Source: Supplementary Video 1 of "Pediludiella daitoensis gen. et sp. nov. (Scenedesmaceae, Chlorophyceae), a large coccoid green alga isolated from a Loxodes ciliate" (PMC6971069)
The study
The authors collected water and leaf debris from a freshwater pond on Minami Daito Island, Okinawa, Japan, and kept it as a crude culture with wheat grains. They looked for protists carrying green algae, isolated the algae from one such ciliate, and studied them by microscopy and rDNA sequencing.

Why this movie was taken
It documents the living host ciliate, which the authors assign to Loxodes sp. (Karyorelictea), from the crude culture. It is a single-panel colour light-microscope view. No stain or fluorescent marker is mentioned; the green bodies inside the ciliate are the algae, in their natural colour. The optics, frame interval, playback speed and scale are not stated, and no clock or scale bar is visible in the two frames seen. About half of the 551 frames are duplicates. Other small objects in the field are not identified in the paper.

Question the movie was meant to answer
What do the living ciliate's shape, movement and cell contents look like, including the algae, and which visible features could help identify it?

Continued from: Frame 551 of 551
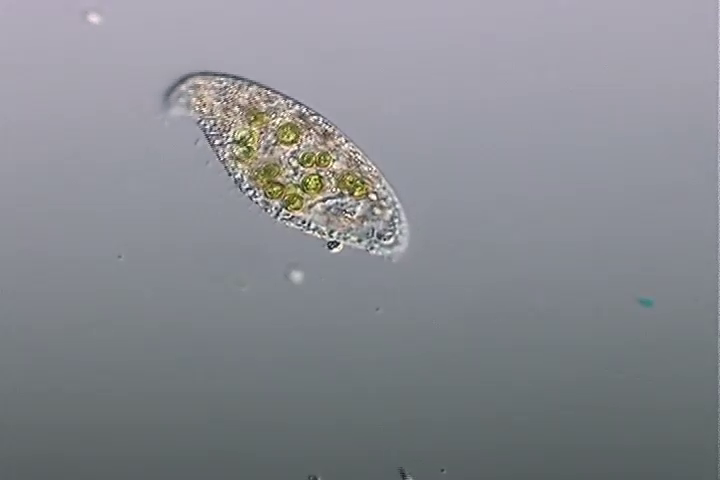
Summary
A single ciliate, flat with a hooked beak, carries about a dozen rounded algae in dense, granular mid-body cytoplasm. From frame 1 to 551 it circles almost in place, always toward its convex side, for about one and three-quarter laps; the first lap is complete by frame 303. Its beak travels about twice as far as its tail, so the pivot lies about two-thirds of the way back. The turn is fastest at the start (near 1.45° per frame) and slowest in the last third (near 1°). Uneven ciliary thrust or rear drag probably causes the circling, but the beat is never resolved.

Slips near frames 323-361 are slide movements: free particles shift with the cell, whose turning continues without a visible stop or reversal. The algae keep their order, pigment and spacing and the body keeps its length, so no streaming, division, digestion or contraction shows. Two small bodies leave the host. A pale bump on the concave edge (by about 75) becomes a protruding sphere (by about 285), loosens near 400 and is left behind by 501. One of two refractile bodies in the tail passes the tip after 361, and near 390 darts away as a swimmer. The tail-side sphere stays. A fixed speck lies in the optics and says nothing about feeding. Real intervals are unknown.

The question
The movie answers it partly. Shape is clear: the body is leaf-like, with a blunt beak hooked toward the concave edge and a narrower tail (frames 1, 345, 551). Movement is clear only as slow, nearly rigid pivoting (1-303, 345-551); no free forward swimming or strong bending shows. The algae are rounded, unequal in size and well pigmented, lying mid-body and largely absent from beak and tail (45, 345, 551). Fine hairs, probably cilia, appear at the edge (45, 501). The outline fits *Loxodes*, but mouth, nuclei, Müller vesicles and ciliary rows are not identifiable, so species, and whether the algae are symbionts or food, stay open.

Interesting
First, the turn is persistently one-sided, survives slide movement and slows by about 15% over most of the second lap. It could be a lasting ciliary imbalance, contact with the glass, or a response to light or oxygen, both reported to affect *Loxodes* in other work. The behaviour is certain, the cause is not. High-speed imaging of cilia in deeper chambers, with light and oxygen varied, would test this.

Second, the algae keep their neighbours throughout, and a large central one shows internal partitions (431, 501). The cytoplasm may hold them firmly, and the partitions may be chloroplast lobes or daughter cells. I am confident of the stable order, unsure of the partitions. Long time-lapse of starved hosts, chlorophyll fluorescence and electron microscopy could separate retention, division and digestion.

Third, while the algae stay fixed, the two refractile bodies in the tail shift against each other and one departs swimming (361-393), and a sphere emerges at the concave edge and detaches (251-431). They may be small organisms lodged in or against the host, prey escaping, or, for the passive sphere, expelled material. The departures are clear; whether either body was inside the cell is not. Focus series through the tail and edge, or feeding with labelled flagellates and beads, could tell inside from outside.

